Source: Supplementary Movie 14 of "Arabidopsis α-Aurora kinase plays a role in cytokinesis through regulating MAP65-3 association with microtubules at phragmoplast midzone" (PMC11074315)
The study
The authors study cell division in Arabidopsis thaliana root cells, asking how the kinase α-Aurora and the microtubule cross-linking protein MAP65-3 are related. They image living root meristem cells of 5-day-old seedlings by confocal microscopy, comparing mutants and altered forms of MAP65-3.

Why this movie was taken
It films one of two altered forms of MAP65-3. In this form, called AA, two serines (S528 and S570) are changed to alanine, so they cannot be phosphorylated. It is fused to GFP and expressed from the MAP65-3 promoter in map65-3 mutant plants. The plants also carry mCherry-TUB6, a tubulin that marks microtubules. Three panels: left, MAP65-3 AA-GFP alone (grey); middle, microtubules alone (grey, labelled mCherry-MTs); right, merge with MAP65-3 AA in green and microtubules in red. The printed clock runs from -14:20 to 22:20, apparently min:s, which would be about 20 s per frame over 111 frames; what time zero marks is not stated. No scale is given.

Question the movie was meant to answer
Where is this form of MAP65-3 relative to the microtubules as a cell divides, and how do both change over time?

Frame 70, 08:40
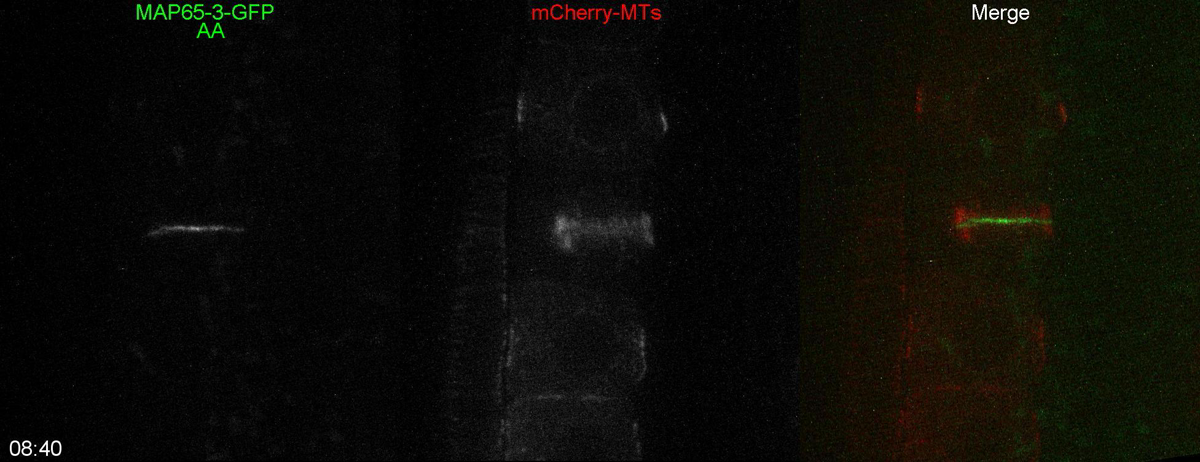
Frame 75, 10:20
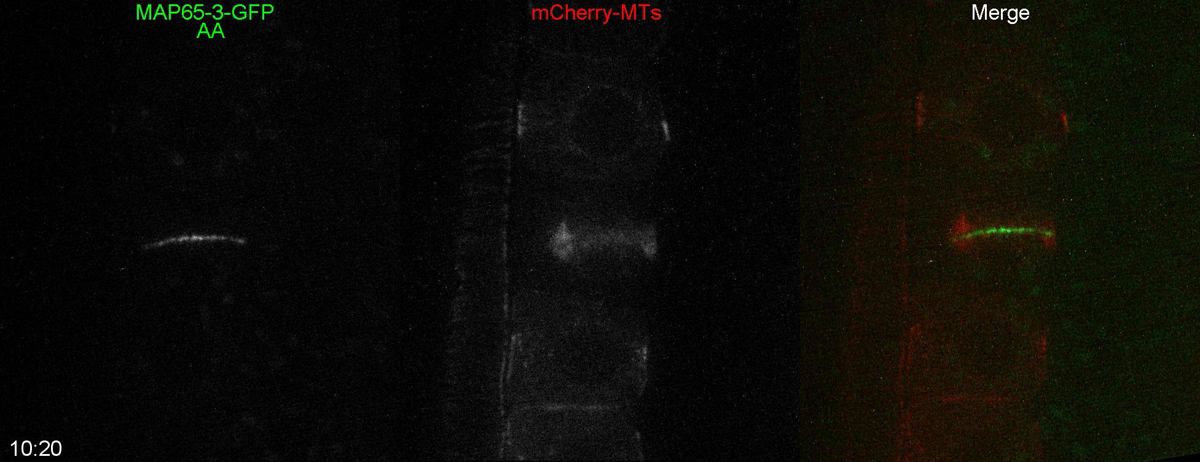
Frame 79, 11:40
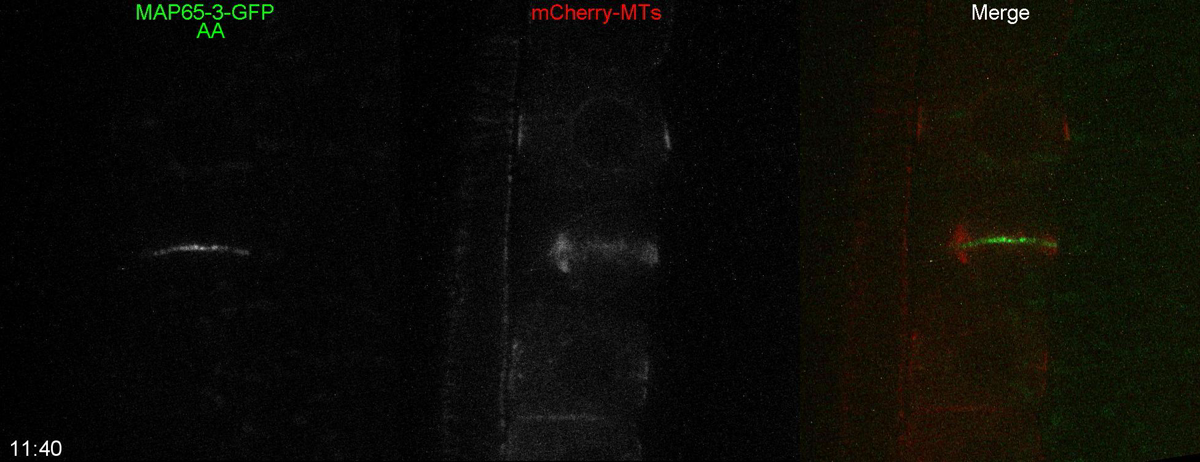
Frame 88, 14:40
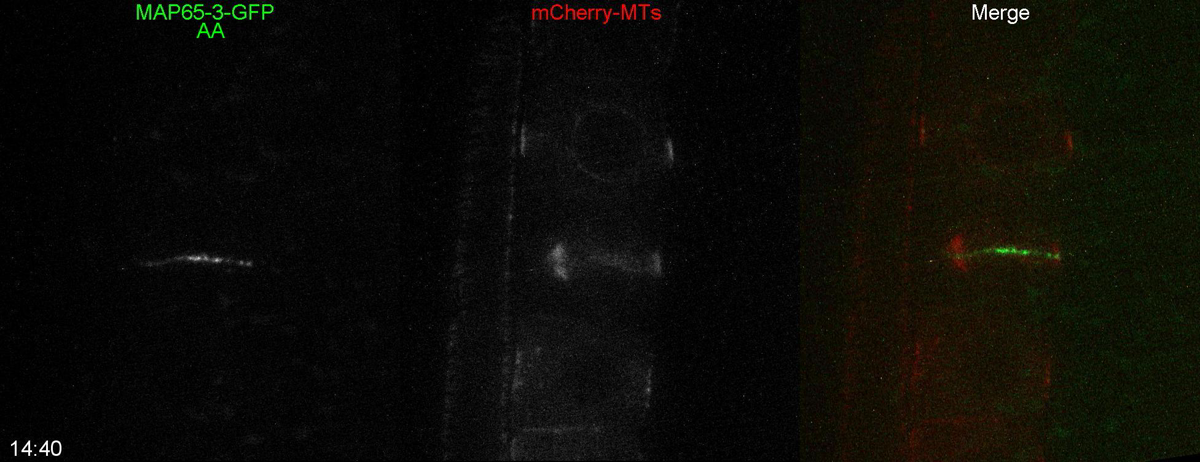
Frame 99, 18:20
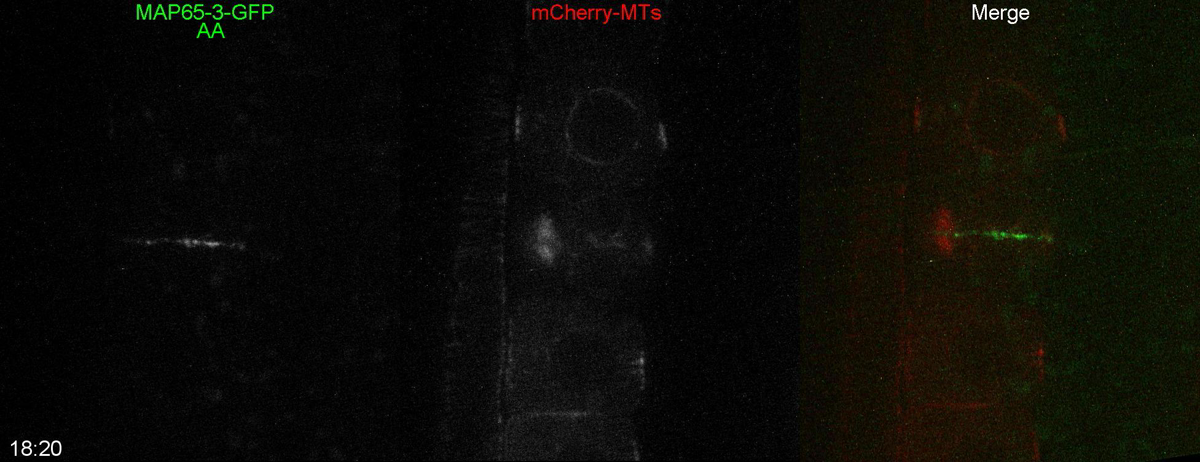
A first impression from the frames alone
MAP65-3 AA stays on the midline after tubulin there has dropped to near background. Seen in frames: the AA line is brightest centrally at 08:40 while tubulin thins, and still spans the region at 22:20, after central tubulin nears background at about 20:00. Established: MAP65-3 binds antiparallel microtubule overlaps, so it would be expected to leave with them. According to the earlier notes, the study's unmodified film shows the protein leaving the centre with tubulin. Inference: the non-phosphorylatable form fails to release, holds very short overlaps below mCherry detection, or binds a non-microtubule partner on the cell plate. The last possibility would be a microtubule-independent pool of a microtubule cross-linker.

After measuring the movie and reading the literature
Mutant cross-linker lingers where microtubules have cleared
In the one cell filmed, a form of the plant protein MAP65-3 that cannot be phosphorylated stays along the middle of the forming cell wall after most of the microtubules it normally joins have gone, which is the result the source paper reports and its reviewers debated.

No experiment in this material removes the microtubules, so whether the late protein needs them is untested. What can be tested is whether it outlasts them, and it does, in the one AA cell filmed with a tubulin marker.

During plant cytokinesis the phragmoplast clears microtubules from its middle as it grows outward, and MAP65-3, which cross-links antiparallel microtubules, should leave with them (established). I corrected a constant 9 px offset between panels and followed the interior in four films, one cell each. When interior tubulin first fell to a quarter, GFP stood at 65% for AA, 23% for unmodified MAP65-3 and 25% for the phosphomimetic DD. In aur1 aur2, where the kinase is impaired, unmodified MAP65-3 stood at 129%. At 8% tubulin the values were 32%, 7%, 7% and 75%. GFP exceeded twice the tubulin fraction in 24 of 24 late AA frames and 59 of 59 in aur1 aur2, against 0 of 43 in control and 0 of 32 in DD. Leading-edge tubulin holds steady, so bleaching does not explain the loss, and the tubulin band is too wide to be bleed-through.

This supports slow release when Aurora cannot phosphorylate MAP65-3. The paper's FRAP agrees, in the midzone and on tobacco microtubules. What holds the late pool is inferred. Tubulin under the AA line is low but not absent, which allows sparse overlaps. Against that, in aur1 aur2 after 17 min tubulin is only a diffuse haze like the cleared control, while the GFP line remains, and BUB3.1 and kinesin-12A also extend across the interior. That allows a partner, though the authors report that those proteins follow MAP65-3 and that pull-downs found no change. Fine-scale correlation could not decide. AA is also fading: it has lost 78% of its early interior signal when the film ends, so permanent retention is not shown.

The finding is in the paper. It cites this movie for AA persisting in a disk, marks the retained line in Fig. 6h at 18:20, shows it on the cell plate in Fig. 6j, and discusses failed release from microtubules or membranes. The review file holds the same argument over residual microtubules and partner proteins. A related persistence nearer the leading edge is known in sac9-3.

The observation is confirmed, slow release is supported, and the microtubule-independent pool is untested. Late oryzalin would decide it.

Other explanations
1) Non-microtubule partner on the cell plate (membrane, TRAPPII, BUB3.1, kinesin-12). For: S10 after 17 min; AA follows the FM4-64 plate in S16; BUB3.1 and kinesin-12A also extend across the interior in aur1 aur2 (Supp. Fig. S5), as the reviewer argued. Against: the authors report that both need MAP65-3 for recruitment and that binding is unchanged by phosphorylation; pull-downs found no significant interactome difference, which they call limited; TRS120 appears at the edges, not the centre, at 09:00 in aur1 aur2, which speaks against TRAPPII; S10 and S16 interior signal fades with time. About 0.3 as a contributor; untested.
2) mCherry too dim to show normal overlaps. Against: the same measurement shows GFP and tubulin falling together in control and DD. About 0.05 as the whole account; a few undetected overlaps remain possible (that is the overlap explanation).
3) Cell-to-cell difference, not the mutation. For: 1 AA cell, and AA phragmoplasts expand slowly. Against: matching on tubulin level removes timing; the paper reports more than 100 fixed cells from three lines. About 0.1.
4) Bleed-through, drift or mis-registration. Against: widths differ, offset constant and corrected. Below 0.03.

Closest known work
PMC11074315 (source; opened): same movie, same finding, same competing explanations. Left as new here: only the matched GFP/tubulin time course.
PMC10355833 (SAC9 paper, Sci Adv 2023; opened at passages): in sac9-3 the MAP65-3-GFP domain does not shrink late in cytokinesis and branches arise from its inner domain. Same: MAP65-3 persisting at the cell plate. Differs: phosphoinositide phosphatase mutant, retention within about 2 um of the leading edge, not across the centre, and no phospho-site mutant.
PMC6421500 (review of MAP phosphorylation; not opened, search result only): background.
Steiner et al. 2016 (MAP65-3 and membranes): seen only as a citation in the review file; not opened.

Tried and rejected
The first kymograph with a fixed centre column was disturbed by stage jumps, so a window relative to phragmoplast extent was used. An apparent AA GFP/tubulin correlation of 0.7-0.8 late mostly vanished after detrending and mirror controls, so it is not used as evidence of overlaps. Bleed-through rejected on width; mCherry bleaching rejected because edge tubulin holds. A search for PRC1 retained after microtubule loss gave no direct match.

